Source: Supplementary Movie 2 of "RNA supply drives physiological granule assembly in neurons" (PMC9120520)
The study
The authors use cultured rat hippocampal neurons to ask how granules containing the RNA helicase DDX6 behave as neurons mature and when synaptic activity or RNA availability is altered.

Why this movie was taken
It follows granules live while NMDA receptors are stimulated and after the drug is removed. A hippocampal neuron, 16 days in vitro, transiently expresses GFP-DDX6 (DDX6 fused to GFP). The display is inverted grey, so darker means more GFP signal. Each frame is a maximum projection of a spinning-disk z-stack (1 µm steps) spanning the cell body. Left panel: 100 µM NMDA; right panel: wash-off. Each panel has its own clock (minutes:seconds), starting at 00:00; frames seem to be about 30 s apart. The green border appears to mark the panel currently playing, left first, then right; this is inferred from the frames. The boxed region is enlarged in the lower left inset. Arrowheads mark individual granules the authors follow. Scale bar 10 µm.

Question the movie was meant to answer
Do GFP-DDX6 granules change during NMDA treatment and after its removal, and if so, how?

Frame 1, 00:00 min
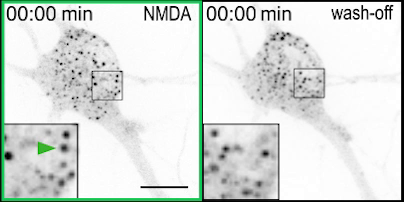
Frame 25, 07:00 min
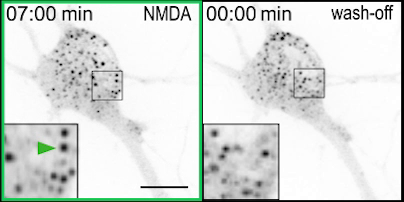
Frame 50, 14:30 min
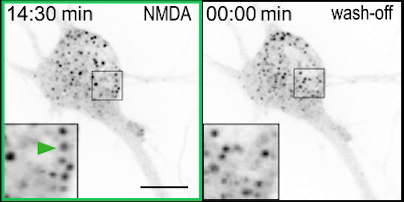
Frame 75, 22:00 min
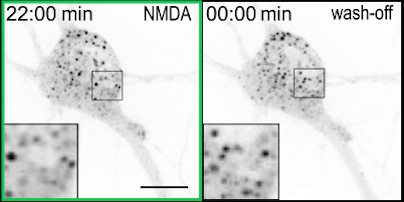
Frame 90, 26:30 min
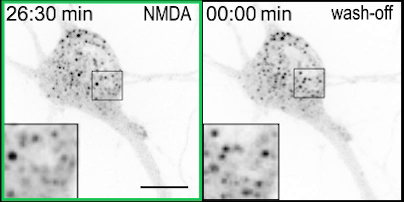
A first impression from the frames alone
Granule loss under NMDA follows a slow spatial order from the dendrite base toward the nucleus. Seen: the arc of granules at the dendrite base loses signal within about 5 min. The marked granule at the soma edge goes between 9:30 and 20:30. Two granules beside the nucleus fade from 17:00, a close pair from 22:30 and the far edge after 23:30. Known: calcium entry through NMDA receptors acts within seconds, so ion diffusion alone could not set a front lasting tens of minutes. Inference: a slower regional signal (kinase or phosphatase state, ATP loss, local translation) may spread inward from the dendrite. A slowly tilting or sinking soma would produce the same order, and neurites beside the soma do sharpen late in NMDA.

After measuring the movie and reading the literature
Granules fade under NMDA, but no spreading front
In the one nerve cell filmed, 29 of 54 followed RNA granules lost half their signal during NMDA, but the timing of those losses bore no relation to distance from the dendrite base, so the apparent inward front comes from a few chosen granules.

The first reader saw granules vanish in sequence under NMDA: dendrite base, cell edge, then beside the nucleus and the far edge. Those single events are mostly in the pixels. The arc at the dendrite base loses over half its granule signal by 6 min, the marked edge granule reaches half-loss at 14.5 min, one granule beside the nucleus at about 21.5 min and a far-edge granule at 22.5 min.

They are a selection. Of 54 granules followed from the first frame, 29 lost half their signal, and their loss times bore no relation to distance from the dendrite base (rho 0.01, p=0.96). Stricter sets agreed: -0.12 for 24 and -0.09 for 16. Neighbours were no more alike than shuffled pairs, and two granules 1.5 um apart had opposite fates. A planted front of the claimed speed was detected in 95% or more of runs with the lost granules. Two results lean the other way without significance: a looser tracker gave 0.42 for 14 lost granules (p=0.14), and the right half of the cell gave 0.33 (p=0.23). Losses were also more frequent within 6 um of the dendrite base, 5 of 6 against 24 of 48 (p=0.20).

I tested whether a focus shift explains the late losses. For two objects beside the nucleus it fits: they dim as the right-hand neurite brightens, and at wash-off they return in place within 4 min as that neurite halves. It fails as a general cause. Only one of four neurites behaves this way, two others move with the granule, and the link vanishes once slow trends are removed. Of eight bright granules lost after 15 min, two returned within 4 min; of three lost earlier, none did. Most of these losses are therefore compatible with the real NMDA disassembly that the paper reports, at different times in different granules. That cause is inferred: there is no vehicle movie, volume marker or z-stack.

The paper describes gradual disassembly and shows this cell, with no timing by position. The nearest other work finds G3BP1 granule loss in neurites but not soma, and faster ATP loss in dendrites than soma under the same NMDA dose. The latter makes a regional signal conceivable, but this movie does not show one. Neither other movie contains NMDA-treated granules, so repetition is untestable. The claim of an ordered front should be dropped; nothing new remains beyond this negative result in one cell.

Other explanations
(1) Slow inward signal as a general front: about 5%. For: the selected sequence; weak positive trend in the first tracker and right half; ATP falls faster in dendrites than soma under 100 uM NMDA in other neurons. Against: rho -0.12 to 0.01 in four cleaned or full lost-only sets; opposite fates 1.5 um apart.
(2) Real NMDA disassembly with granule-to-granule timing: about 65% as the main cause of the losses. For: 9 of 11 bright fixed-site losses do not return within about 4 min of wash-off; fixed-cell data. Against: the two near-nuclear objects return at once; some objects appear during NMDA; box lines can contaminate edge sites.
(3) Depth shift or tilt of part of the cell: likely for two near-nuclear objects, not supported as a general cause.
(4) Early local loss at the dendrite base only: open, about 30%. For: arc falls by more than half by 6 min, 5/6 lost. Against: Fisher p=0.20; whole-soma contrast dips to 2413 and recovers to 3063 in the same minutes, adjacent bump changes.
(5) Bleaching: under 5%; stable granules 110 -> 102, 85 -> 99.
(6) Fast true reassembly of the two near-nuclear objects on wash-off: about 35% for those two; not separable without stacks.

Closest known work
PMC9120520 (opened): nearest; same movie, reports gradual disassembly without spatial timing. PMC13219515 (opened): glutamate reduces G3BP1 granules in dendrites and axons but not notably in soma; different granule, fixed cells, 2 h, no front. PMC4547083 (opened): 100 uM NMDA lowers ATP faster in dendrites than in soma with similar calcium rise; no granules, no front. PMC10847504 (opened, one passage): NMDA raises DDX6-Ago2 binding from 4 min; biochemical. Searches found no spatial front of granule loss. What is left as new: nothing positive; only the negative result that loss time is unrelated to position in this cell.

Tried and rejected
My first report gave a focus shift 80% for the late losses; the extra test (four neurites, strict return count 2 of 8, differenced correlation) came out against that as a general cause, so it is narrowed to two objects. First tracker had border detections and neighbour swaps; replaced. Other axes, bright granules only (0.14; 0.01), distance from nucleus (-0.05, p=0.71): none significant. Loose return count (21 of 29) is not used: matching is loose and random sites give 17. Bleaching and in-plane drift rejected.

